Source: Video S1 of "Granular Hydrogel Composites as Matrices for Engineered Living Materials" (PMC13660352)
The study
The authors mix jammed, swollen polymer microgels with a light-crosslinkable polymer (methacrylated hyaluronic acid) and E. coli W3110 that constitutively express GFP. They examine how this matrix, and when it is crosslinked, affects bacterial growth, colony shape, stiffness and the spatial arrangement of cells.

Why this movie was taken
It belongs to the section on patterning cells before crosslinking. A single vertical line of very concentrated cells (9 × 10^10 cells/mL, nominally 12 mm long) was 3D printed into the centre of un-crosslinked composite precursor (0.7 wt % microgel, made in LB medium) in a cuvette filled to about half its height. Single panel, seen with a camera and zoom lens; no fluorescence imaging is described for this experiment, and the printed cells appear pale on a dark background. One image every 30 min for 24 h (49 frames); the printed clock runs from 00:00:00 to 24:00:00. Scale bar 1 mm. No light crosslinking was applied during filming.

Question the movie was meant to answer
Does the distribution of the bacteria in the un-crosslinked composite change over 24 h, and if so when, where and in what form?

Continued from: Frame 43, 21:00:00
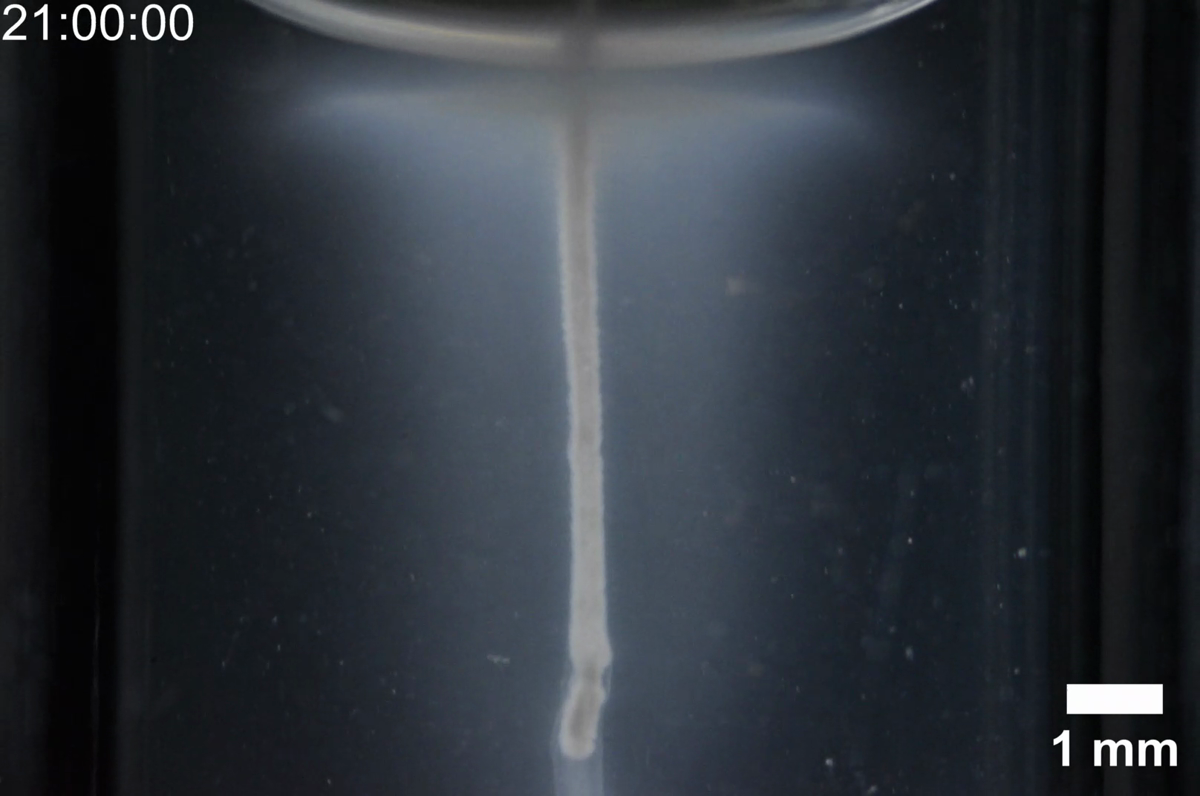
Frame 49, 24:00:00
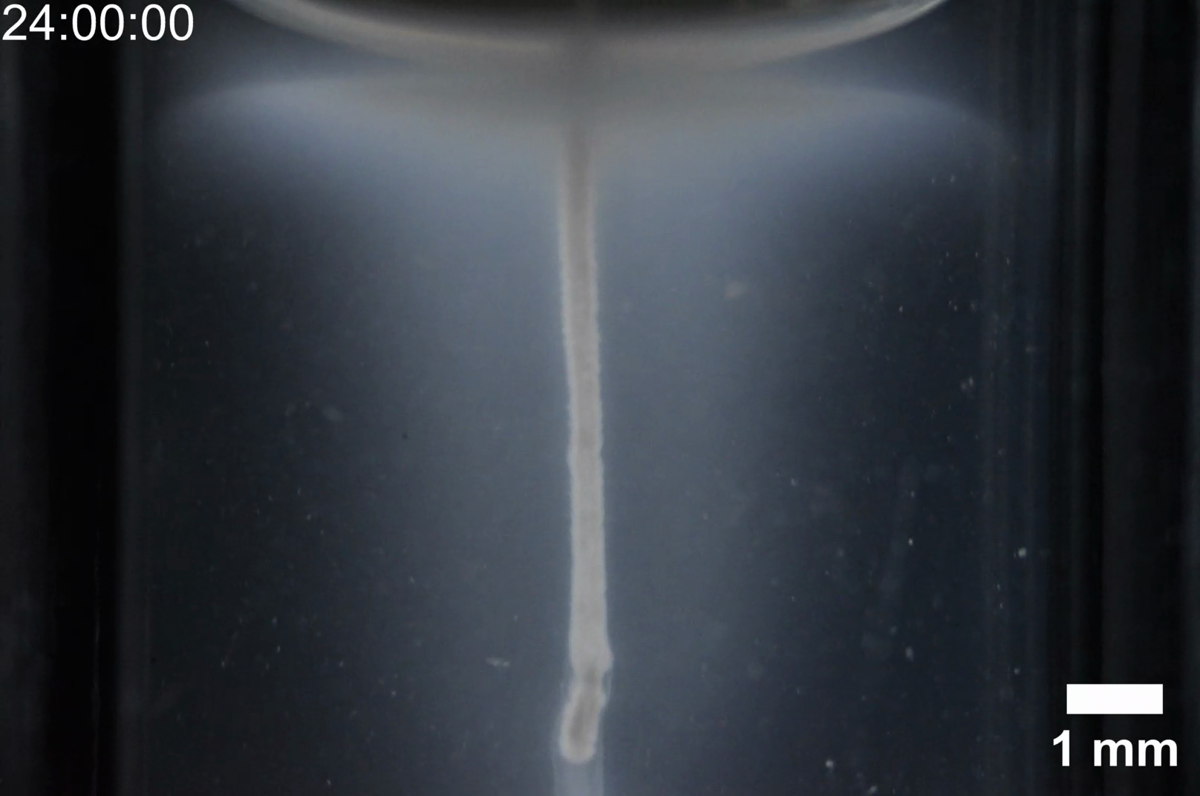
The bacteria under the air surface have nearly spanned the cuvette: the bright cap reaches about 4 mm to either side, up from 3 mm. It advances steadily at a little over 0.2 mm per hour until 22:00, appears roughly 0.5 mm farther out on both sides at 22:30, then resumes at about 0.2 mm per hour. This is probably a gap in the recording rather than a burst of swimming or growth. In the same step the haze brightens and widens at every depth by four to five intervals' worth, and the meniscus drops and the gel's specks sink by more than usual, while the cuvette walls stay the same. About two hours may therefore be missing, so the end could be later than the clock says.

Cells also fill in below the cap, thickening its arms into a wedge, while the deeper column widens less, much of it in that step. This still fits oxygen-limited growth and aerotaxis near the air.

The cord keeps its shape, and specks near it have sunk by only about 0.1 mm over the movie, with almost no outward drift. The uncrosslinked matrix thus holds the bulk of the printed line but not its motile or growing escapees, which first became visible as a faint haze at about 02:30. Crosslinking might confine them, but this movie does not test that.

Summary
A dense cord of E. coli sits in jammed microgels that hold it mechanically, while the LB and polymer between the particles leave routes out. During the first 3 h the cord stayed sharp-edged and widened only slightly, while a faint streak below its tip, probably sparse cells in the nozzle's path, brightened early. A very faint haze bordered the cord from about 02:30, spread outward from about 04:00, and reached a little over 1 mm to either side by 06:00 and roughly 1.7 mm by 09:00, probably through swimming and growth. A tighter fringe strengthened at the cord's surface from about 04:30. From 10:30 the haze thickened into a plume around the upper cord. From 13:30 it flared into a shallow layer beneath the air surface, which advanced steadily at a little over 0.2 mm per hour, reaching about 2.3 mm to either side at 18:00 and 4 mm at 24:00. Deeper cells spread along the whole cord from early on but built up to lower density, forming a broad column. Oxygen entering from above and consumed on the way down probably sets this pattern. Comparing the ends of the movie, the cord and its tight fringe widened from about 0.25 to 0.37 mm, mostly by 12:00, so the line was largely, but not perfectly, preserved. Everything jumps by four to five intervals' worth between 22:00 and 22:30, so about two hours of recording may be missing there.

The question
Yes, the distribution changes. A faint haze appears along the cord from about 02:30 and reaches more than 1 mm by 06:00, with a tight fringe from about 04:30. It becomes a diffuse cloud along the whole cord (09:00), densest around the upper cord (12:00). A spreading layer beneath the air surface forms from about 13:30 (18:00, 24:00), above a weaker column around the deeper cord. The printed line remains recognisable throughout. The movie answers when, where and in what form clearly for cells dense enough to scatter visibly, except that times after 22:00 may run about two hours late. It answers only partly overall, because sparse cells are invisible and the dark gap beneath the meniscus is ambiguous. It does not separate growth from swimming, establish oxygen as the cause, or show what crosslinking would change.

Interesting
1. The brightest layer begins about 0.4 mm below the air, not at it. Cells might gather at a preferred oxygen level: in another hydrogel with one oxygenated side, W3110 and most other strains gathered inside the gel, whereas MG1655 massed at the surface (PMC4726332). Meniscus shading could also create the gap. Confidence is low. Test with oxygen microsensors, fluorescence sections, a nitrogen headspace and mutants lacking the oxygen-sensing receptors Aer and Tsr.

2. Most of the cord persists while a cloud leaves it, and the sparse streak below brightens several-fold within about 9 h. The core may be starved or dead, with escapees drawn from its rim, while sparse cells in fresh LB grow freely. I am fairly confident that escape begins at the surface, but unsure of the core's state and of what the streak is. Test with viability staining, and compare a flagellated strain with a motA or fliC mutant and a growth-arrested one.

3. The cord's lower end sinks: the tip deepens by about 0.36 mm and the kink by about 0.26 mm, while specks beside them sink only about 0.1 mm, mostly after 12:00. Because the kink moves too, settling of dense cells in the nozzle-disturbed path is likelier than growth at the tip alone. Confidence is moderate. Test with printed killed cells or density-matched beads, in a sealed cuvette because the meniscus also drops about 0.3 mm, perhaps by evaporation.

